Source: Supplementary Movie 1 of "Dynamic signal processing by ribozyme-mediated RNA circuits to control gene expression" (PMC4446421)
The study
The authors design RNA molecules ("regazymes") that fuse a ligand-sensing, self-cleaving ribozyme to a small regulatory RNA meant to act on translation of a reporter mRNA, and test them in living Escherichia coli.

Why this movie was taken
It belongs to the single-cell microfluidics experiments. The label printed in the frames reads "JS006: theoHHAzRAJ12": theoHHAzRAJ12 is the regazyme with a theophylline sensor and the riboregulator RAJ12; JS006 is presumably the bacterial strain. The reporter is superfolder GFP carrying a degradation tag. Cells grow as a single layer in a microchamber while the medium is changed over time; for this system the paper uses 25 mM theophylline, with 1 mM IPTG present throughout. The frames are a single grey-scale panel, most likely the GFP fluorescence channel, although this is not stated. Total magnification is 1600x. There are 77 frames; no clock or scale bar is visible in the frames supplied, and the frame interval and the times of theophylline addition or removal in this file are not given.

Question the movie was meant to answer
Does fluorescence in individual cells change over time when theophylline is supplied in the medium, and if so how and when?

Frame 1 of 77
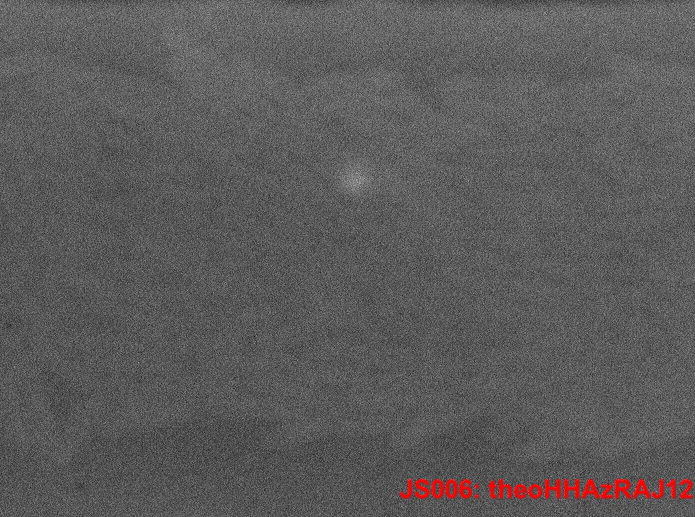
The system is a colony of E. coli carrying an RNA switch. As designed, a messenger RNA encodes superfolder GFP, but a hairpin in its leader traps the ribosome-binding site, so ribosomes rarely start translation; in other work RAJ12-controlled leaders are tightly closed without the riboregulator [PMC6067762]. The cell also transcribes the regazyme theoHHAzRAJ12, in which RAJ12 is held inactive by its fusion to a hammerhead-type ribozyme. Theophylline entering the cell should bind the sensor and promote self-cleavage, freeing RAJ12 to pair with the leader and expose the start site. IPTG, present throughout, presumably keeps the circuit's RNAs transcribed, leaving theophylline as the changing input. The degradation tag sends GFP to cellular proteases, and growth dilutes it, so fluorescence should follow recent translation and be able to fall as well as rise.

At this first frame the reporter appears to be off or very low. The cells already fill the chamber: a continuous layer of very faint rods, most lying across the chamber parallel to its upper and lower edges, glows only slightly above the cell-free strip beyond its lower edge. If this is the GFP channel, autofluorescence or leaky translation could explain that glow. One diffuse spot is brighter and broader than a rod; it could be debris or an out-of-focus cell. The frame cannot tell whether theophylline has already arrived with GFP yet to be made and mature.

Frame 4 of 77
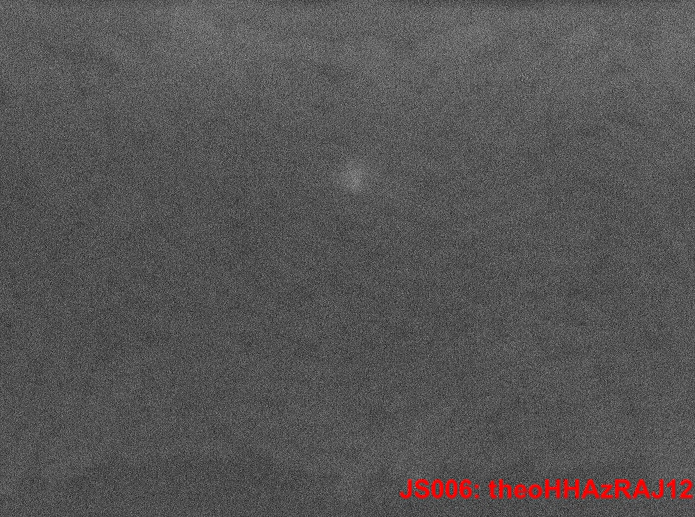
The switch still shows no sign of opening: the cells' light above the cell-free strip stays small and does not rise. Layer and strip both dim by several per cent from frame 1, so this loss is probably bleaching of background or a lamp change, not reporter being cleared. If this is the GFP channel, the cells are either making little GFP or clearing it through proteolysis and growth about as fast as they make it. Any theophylline response, if it has begun, is still hidden behind RNA cleavage, translation and chromophore maturation.

The very faint rods still lie mostly across the chamber, but that alignment is loosening and the cells along both edges change places between frames. The layer is therefore probably growing and pushing cells toward its open edges, even though nothing is being induced.

The single diffuse spot stays almost in place, with only flicker in its brightness and sharpness. A cell in a layer that rearranges like this would be pushed along by its neighbours, so the spot is more likely something stuck to the chamber.

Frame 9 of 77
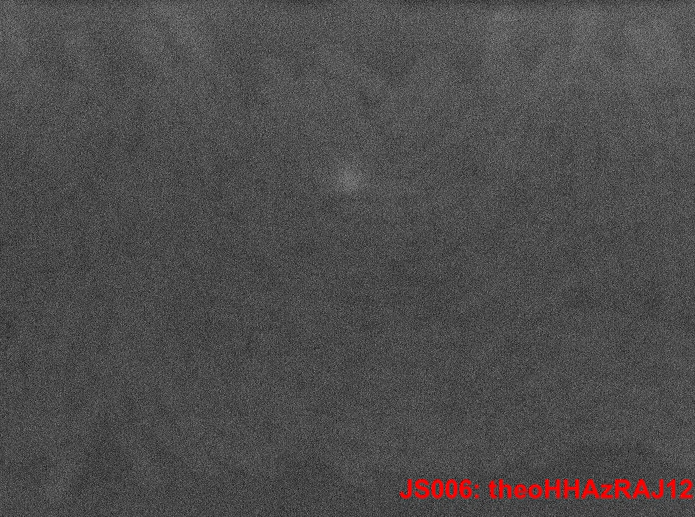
The colony is turning its cells around while the switch stays closed. At frame 4 the faint rods lay mostly across the chamber; by frame 9 those near both edges point outward, while many in the middle still lie across or obliquely. Growing rods in a crowded chamber commonly swing toward the sides where they can be pushed out, so this is probably growth pressure at work in living, dividing cells.

Their reporter has not risen. The layer is roughly a tenth darker than at frame 4, but the cell-free strip beyond it darkens by as much, and the small difference between them is unchanged. The dimming therefore belongs to the background, not to cells losing GFP. If this is the GFP channel, translation of the tagged reporter remains too low to outpace proteolysis and dilution. That would fit RAJ12 still held inactive in the uncleaved regazyme, or theophylline not yet supplied, but low signal alone cannot separate these from a response too weak to detect.

The diffuse spot keeps its place while cells move around it, which strengthens the case for something stuck to the chamber.

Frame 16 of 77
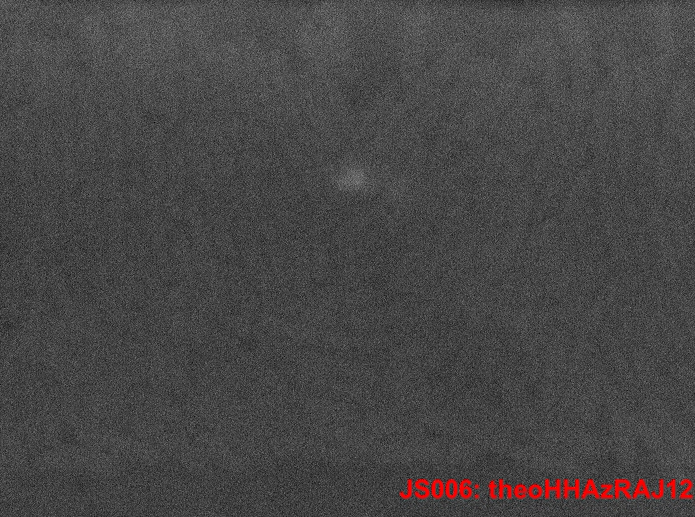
The colony continues to turn its cells toward the open edges, with the switch still closed. By frame 16 most of the faint rods run from one edge of the chamber to the other rather than across it, and the middle of the layer has joined the turn that the edge cells had begun. Cells along the edges rearrange at every frame. This is probably a growing, uninduced layer in which expansion pushes cells out and lines them up along the outflow.

No cell brightens. Layer and cell-free strip dim together by a further few grey levels, so the cells' own light is steady and the decline is probably background bleaching or lamp drift, not leftover reporter being cleared. If this is the GFP channel, the cells still make too little tagged reporter to outpace proteolysis and dilution.

The diffuse spot changes shape slightly but stays put, still more like something stuck than a responding cell.

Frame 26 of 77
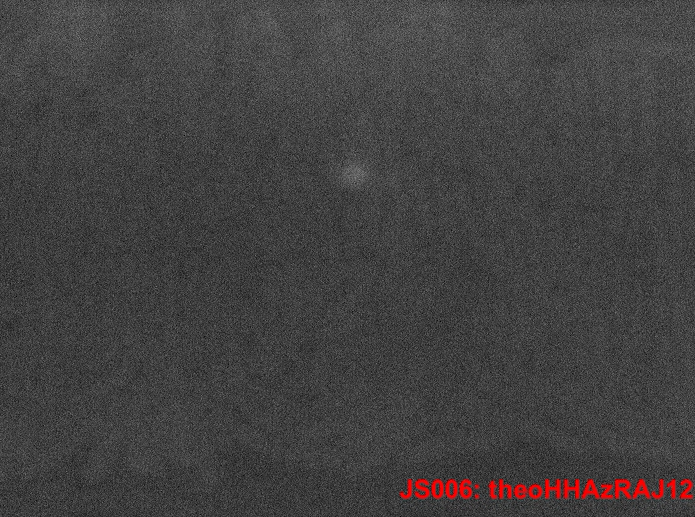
The switch remains closed about a third of the way through the movie. No isolated cell flares up and fades, so any leaky translation of the reporter mRNA stays low in every cell, without visible bursts. Layer and cell-free strip drift down together, and the cells' excess over the strip is the same as at frame 16. If this is the GFP channel, this is a steady off state: the few GFP molecules made are probably degraded or diluted before they accumulate. Tight closure fits other work, where cells with the RAJ12 leader but no active riboregulator were hardly distinguishable from cells without GFP [PMC6067762].

The faint rods now stand mostly in files running from edge to edge. Their arrangement changes almost completely between frames, so one frame's cells cannot be matched to the next. If growth drives this, it moves cells substantially between exposures, which would suggest minutes rather than seconds per frame. Theophylline has then probably not yet arrived, or has arrived too recently for mature GFP to build up. The fixed spot only flickers, so it still does not look like a responding cell.

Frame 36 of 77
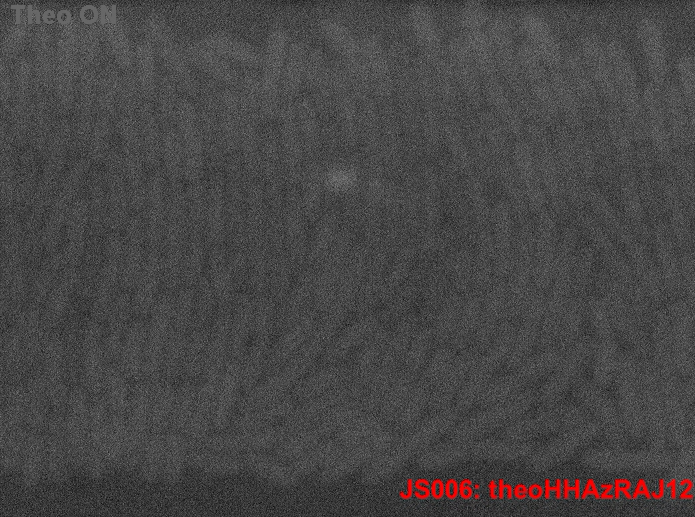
The colony begins to respond as theophylline is marked as present. A "Theo ON" label, absent at frame 33, appears at frame 34. The cells' light above the cell-free strip, steady until then, rises slightly in that frame, doubles by frame 35 and climbs further by 36, while the strip itself does not brighten. The extra light therefore comes from the cells, not from the drug in the medium, and the rise of the whole layer is more than sharper focus could give. The packed rods, barely readable before, now stand out throughout.

If this is GFP, ribosomes are now making tagged reporter faster than the cells clear it, probably because theophylline-triggered cleavage is freeing RAJ12 to expose the start site; the frames do not show that RNA step. All parts of the layer brighten together, as expected when the inducer reaches every cell. Such a quick onset must still include GFP maturation, so frames are probably minutes apart.

From frame 34 much of the packing can be followed from one frame to the next, which was not possible before. Growth has probably slowed, so less dilution could contribute to the rise. The diffuse spot drifts slightly without brightening.

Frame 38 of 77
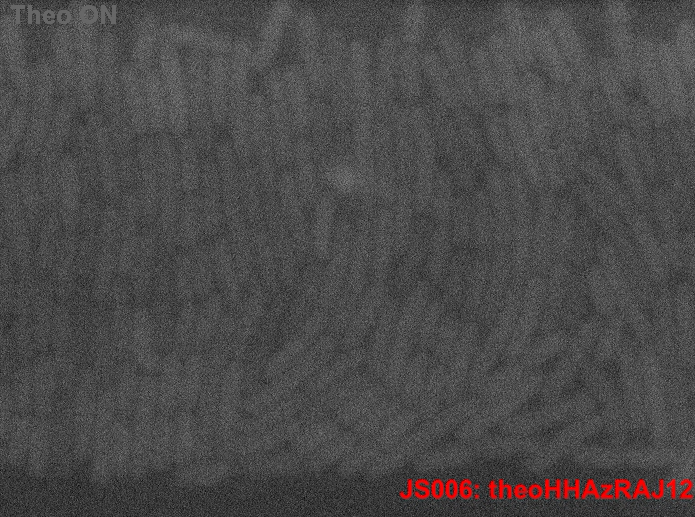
The cells are still accumulating reporter, so the switch is staying open rather than giving a brief pulse. Their light above the cell-free strip grows by about a quarter from frame 36 to 38, reaching roughly three times its level before theophylline; most of this gain comes after frame 37. Rods now stand apart from the darker gaps between them even in the middle of the chamber. The strip beyond the lower edge is unchanged, which keeps the rise in the cells. If this is GFP, production still exceeds proteolysis and dilution, probably as freed RAJ12 opens more leaders and earlier-made GFP matures.

The rise is shared across the layer, with modest differences between cells. Rods near the upper edge look brighter, but that region was already brighter before theophylline, so this does not show that the inducer arrived there first.

Most of the packing can be traced from frame to frame, with the layer stretching toward its edges by somewhere near 6 to 10% per frame. The cells therefore still grow, but apparently more slowly than before, so reduced dilution may add to the signal. The diffuse spot stays put and fades into the brightening layer.

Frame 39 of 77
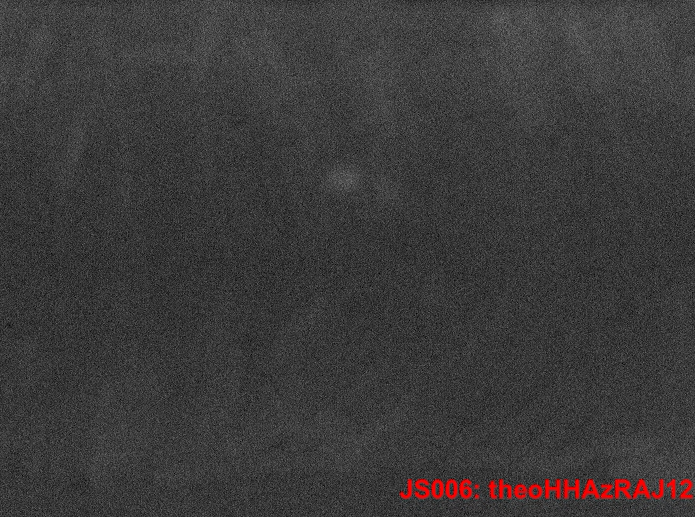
The colony's visible signal collapses in the same frame in which the "Theo ON" label disappears. The packed rods fade almost into noise, leaving faint patches toward the upper edge. The interior falls back to, or slightly below, its level before theophylline, while the cell-free strip and the fixed spot keep theirs. A change of exposure or lamp would have dimmed those too, and defocus would spread the layer's light rather than remove it; the layer's lower boundary is also still crisp. The cells themselves have lost light.

If the label's loss marks withdrawal of the drug, new regazyme RNA should stay mostly uncleaved and the leader should refold over the ribosome-binding site. The speed is the puzzle. RAJ12 already freed cannot be recaptured, so it and the mRNA must decay, while mature GFP must be degraded or diluted. A tagged protein can have a half-life near 8 minutes at 37 °C in E. coli [PMC3511798], so losing nearly all of it in one step would need a long frame interval. A sudden swelling or burst of growth when the drug leaves could dilute it further, or part of the light may not be GFP. The frames cannot choose between these.

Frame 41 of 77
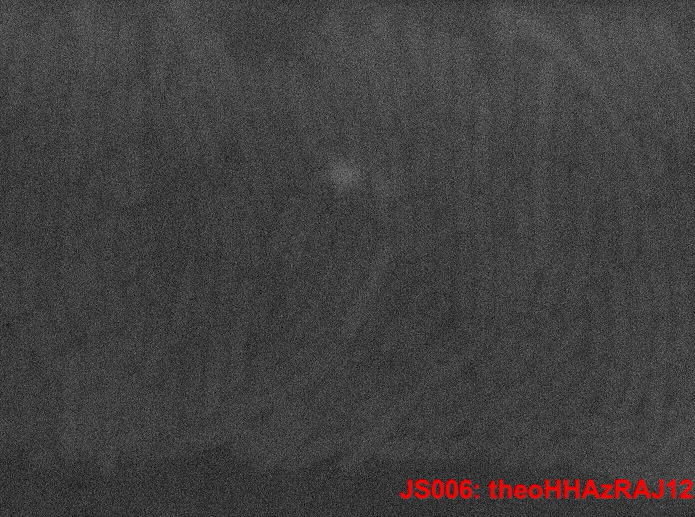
The cells regain part of their signal even though no "Theo ON" label is present. At frame 40 faint streaks extend inward from the edges. By frame 41 long, aligned files of rods span most of the chamber, and the layer's light above the cell-free strip has returned to about half of what it was at the end of the pulse. The strip stays dark, so the added light comes from the cells, and it appears across the layer with only a few rods brighter than their neighbours.

If this is GFP, translation again exceeds proteolysis and dilution for a short time. Lingering RAJ12 and mRNA, GFP still maturing, or theophylline not yet fully washed out could all supply it. None of these readily explains a dip followed by recovery, so the dip probably includes a passing disturbance of the cells as the medium changed, such as swelling or altered growth; this is a guess.

The rods cannot be matched from frame 39 to 41, partly because they are so dim. The spot still stays in place.

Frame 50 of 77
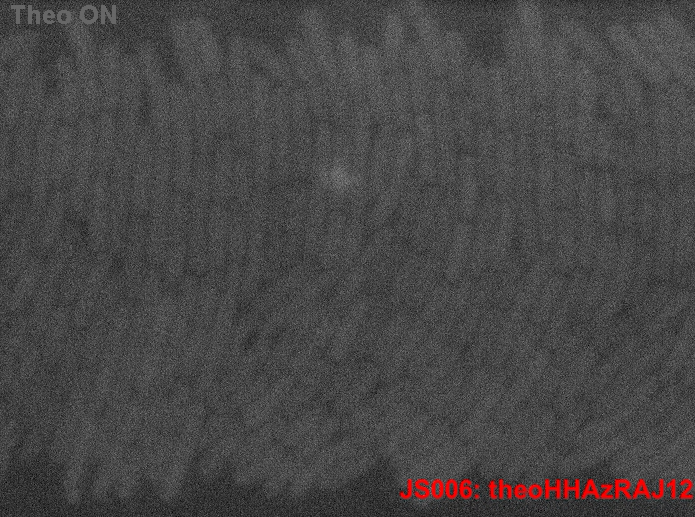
The colony opens the switch a second time, so the circuit appears reversible and reusable. From frame 41 to 47 the cells lose light gradually, until the layer is nearly back to its level before the first pulse. "Theo ON" returns at frame 48 with a slight rise; by frame 49 the cells' light above the cell-free strip has more than doubled, and by frame 50 it matches the peak of the first pulse. Rods stand out side by side from edge to edge. This fits pulsed theophylline: without it, existing RAJ12 and tagged GFP are probably lost to decay, proteolysis and dilution; with it, newly cleaved regazyme frees RAJ12 again.

Two rises matched to the label make a chance fluctuation unlikely, and the gaps beyond the cell ends stay dark, placing the extra light in the cells. The near-immediate onset still sits awkwardly with GFP maturation unless frames are many minutes apart.

The packing changes quickly while the label is absent but becomes easy to follow from frame 49 to 50. Theophylline therefore seems to slow growth again, so weaker dilution or another physiological effect of the drug may add to the rise.

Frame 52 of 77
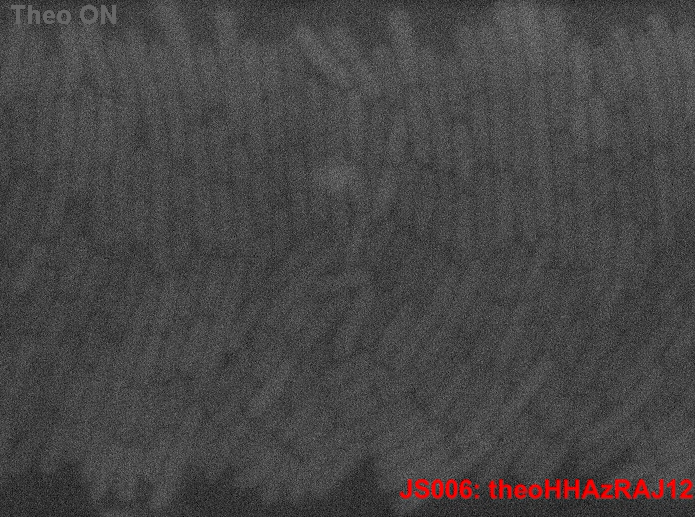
The colony is holding the switch open without further gain. With theophylline still labelled as present, the layer is about as bright at frame 52 as at frame 50, or slightly dimmer. Rods remain distinct from edge to edge, and a few in the lower half stand out increasingly from their neighbours. If this is GFP, synthesis now roughly matches proteolysis and dilution. Theory says the time to reach such a balance is set by how fast the protein is lost, so an early plateau would fit a short-lived, tagged reporter.

The cells keep growing, but slowly. The same packing can be followed across these frames, with the layer stretching outward by roughly 3 to 6% per frame, whereas cells seen without theophylline could hardly be matched from one frame to the next. Slower growth under the drug is plausible: in other E. coli work growth was hardly affected at 2 mM theophylline or less [PMC9927458], and this experiment uses 25 mM. Dilution is then weak, so the plateau would depend more on proteolysis, and part of the cells' brightness may reflect slower dilution rather than faster translation.

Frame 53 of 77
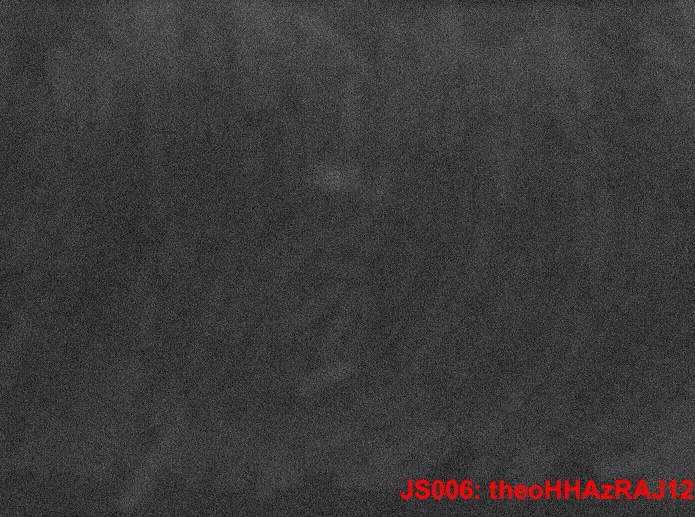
The colony loses its visible signal a second time, again in the frame where the "Theo ON" label disappears. The layer gives up about three quarters of its light above the cell-free strip, and the separation between most neighbouring rods vanishes. If theophylline has been withdrawn, newly made regazyme should stay mostly uncleaved, while freed RAJ12 and reporter mRNA decay and the tagged GFP is proteolysed and diluted.

The loss is in the cells rather than in focus. One bright rod in the lower centre keeps its contrast and well-defined outline while the layer around it goes dark, and the layer's lower boundary is as crisp as before. The strip and the fixed spot are little changed, so illumination is not the cause. That rod is probably one of those already standing out in the pulse, although its shift and tilt between frames leave this uncertain. It shows that cells differ in how much signal they keep.

Even fast proteolysis should leave a fading tail unless frames are many minutes apart. The repeat makes a chance glitch unlikely, but a burst of swelling or growth on withdrawal, or light that is not GFP, remains possible.

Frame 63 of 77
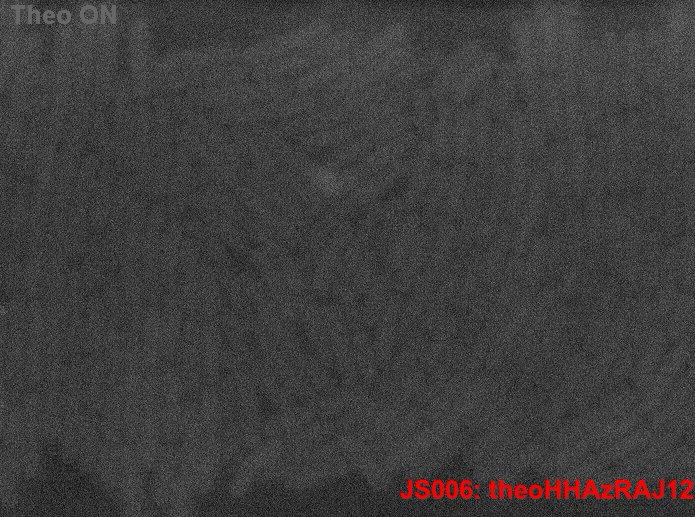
The colony partly recovers its signal, lets it fade gradually, then opens the switch a third time. With "Theo ON" absent, the layer is still dim at frame 54, regains a little over half of its pulse level by frames 56 and 57, and fades from frame 58 to 61. This repeats the dip, rebound and slow fade after the first withdrawal. If this is GFP, the rebound probably draws on surviving RAJ12 and mRNA or GFP still maturing, and the fade shows proteolysis and dilution outpacing synthesis. The dip itself is unexplained.

The bright rod at the lower centre can be followed from frame 53 to 55; it lengthens by about a fifth and turns to lie across the chamber. Its neighbours join it in a swirl that breaks up the parallel files, so the layer is growing and buckling without the drug.

"Theo ON" returns at frame 62, when the layer is still at its lowest. By frame 63 the cells' light above the cell-free strip has doubled, and rods are clearer from edge to edge. A third rise with the label strongly supports repeatable induction. At the same time the rods become easier to follow between frames.

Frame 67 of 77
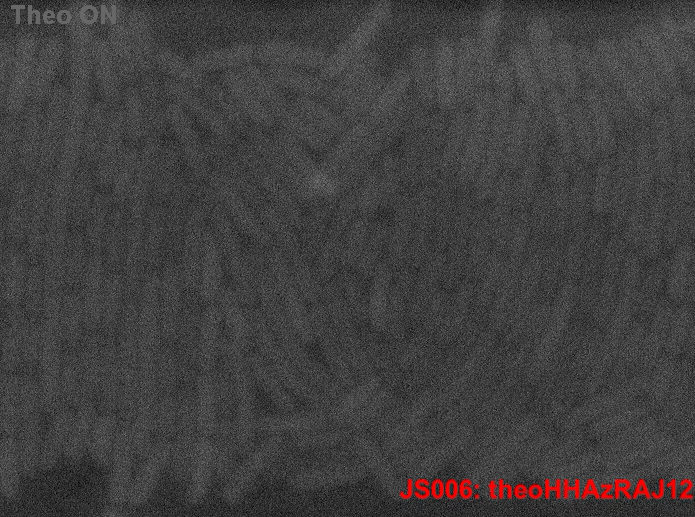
The colony carries its third opening to a plateau instead of accumulating reporter steadily. Nearly all the gain comes by frame 64, when rods become distinct from edge to edge while the gaps beyond the lower cell ends stay dark. The layer peaks around frame 65 at about three times its level before the pulse and is slightly dimmer by 67, across the whole layer, with "Theo ON" still displayed. If this is GFP, freed RAJ12 is probably sustaining translation that proteolysis and dilution soon balance, as in the second pulse. The small dip does not show the switch closing.

Cells dim and brighten largely together, with no clear non-responders, though faint differences would be lost in noise.

Individual rods can be followed throughout, including a tilted group that moves only slightly beyond the upper edge. The layer stretches by only about 3% between frames 65 and 66. Growth therefore continues but is slow under theophylline, as in the second pulse. Weak dilution means that proteolysis, rather than growth, probably sets most of the balance, and that slow growth itself may help keep the cells bright.

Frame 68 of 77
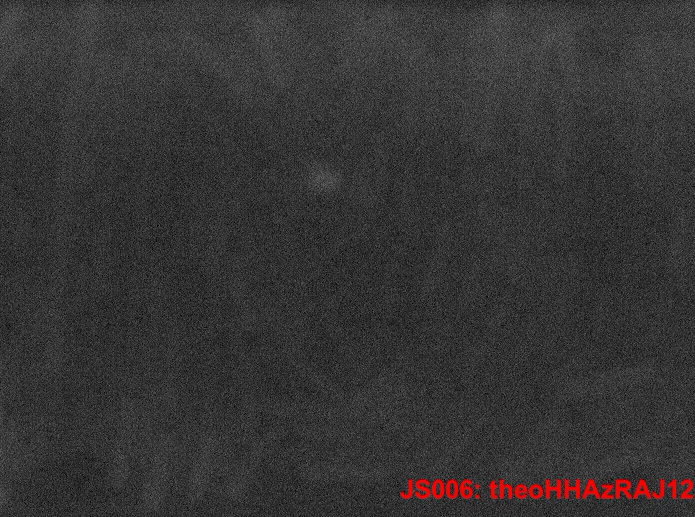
The colony loses its visible signal for the third time, again in the frame where the "Theo ON" label disappears. The packed rods fade across the layer, which gives up about three quarters of its light above the cell-free strip; faint rods persist along the edges and in a few files. If theophylline has been withdrawn, new regazyme should now stay mostly uncleaved, so no fresh RAJ12 is released. Cleavage is irreversible, though, so RAJ12 already freed must decay along with the reporter mRNA, and existing GFP must be degraded or diluted. The cells should therefore fade over a tail rather than switch off in one step.

The drop nevertheless belongs to the cells. The fixed spot is as bright and as sharp as before, the layer's lower boundary stays crisp, and the strip changes far less, which argues against illumination and focus. After the earlier losses part of the signal came back within a few frames, so this drop probably also combines reporter loss with a passing change in the cells as the drug leaves, such as swelling or a jump in growth. Only a sustained, gradual decline would show that the switch is closing.

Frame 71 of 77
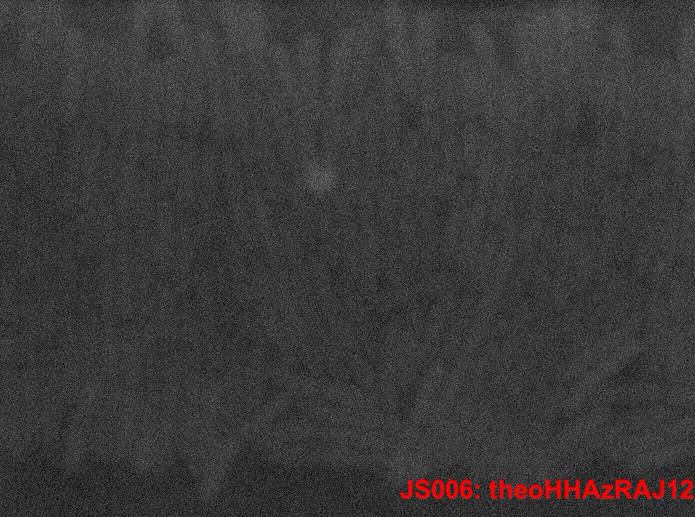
The colony regains part of its signal after the "Theo ON" label goes, so the switch did not fully shut at frame 68. With the label absent, files of rods return at frame 69, and by frame 70 they reach from edge to edge. The cells' light above the cell-free strip climbs to about two thirds of its pulse level and is steady at frame 71. All three withdrawals have now given the same sequence, a one-frame collapse followed by partial recovery. The incomplete recovery suggests a lasting loss of reporter beneath a transient dip.

If this is GFP, the signal that returns is probably kept up by RAJ12 already freed, by surviving mRNA and by GFP still maturing. Slow washout of theophylline could do the same. The transient part is probably a response of the cells to the medium change, because focus and illumination stayed steady, but the frames do not identify it. The cells have not begun the sustained fade that would show loss outpacing synthesis.

Rods rearrange much more between frames than under theophylline, and a splayed group pushes past the lower edge. Growth has probably sped up again, which dilutes old GFP and makes some continued synthesis likely.

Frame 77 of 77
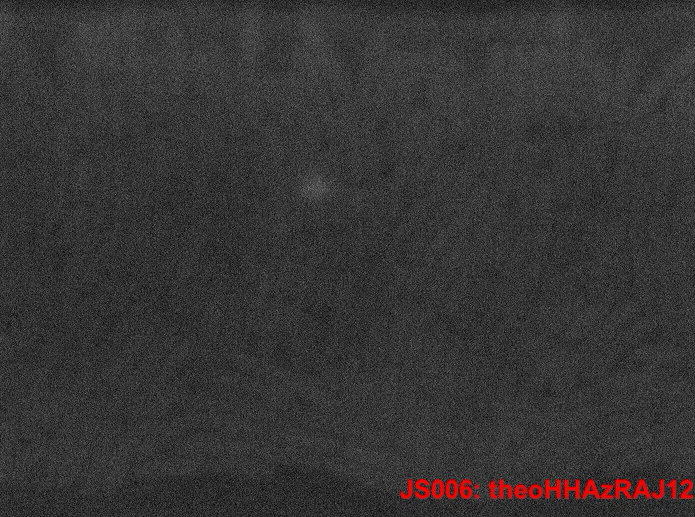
The colony is now probably closing the switch, with reporter lost gradually across the layer. With "Theo ON" absent throughout, the cells' light above the cell-free strip barely changes at frames 72 and 73, weakens through 74 and 75, and by 77 has lost about a third, ending somewhat above its level before the first pulse. Rods become hard to read in the interior. The dark gap beyond the lower cell ends stays crisp and the fixed spot keeps its sharpness, so defocus does not explain the fade.

If this is GFP, proteolysis and growth dilution now outpace synthesis as freed RAJ12 and reporter mRNA decay without fresh cleavage. This is the sustained fade missing at frame 71, and it resembles the declines after the first two pulses. Rods still change places quickly, so growth probably continues and helps dilute GFP.

Overall, three rises with theophylline and three later fades support a reversible response shared across the layer. It is weak, however. The drug also appears to slow growth, and each withdrawal brings an unexplained one-frame dip, so the true kinetics and the share owed to RAJ12 remain unclear.

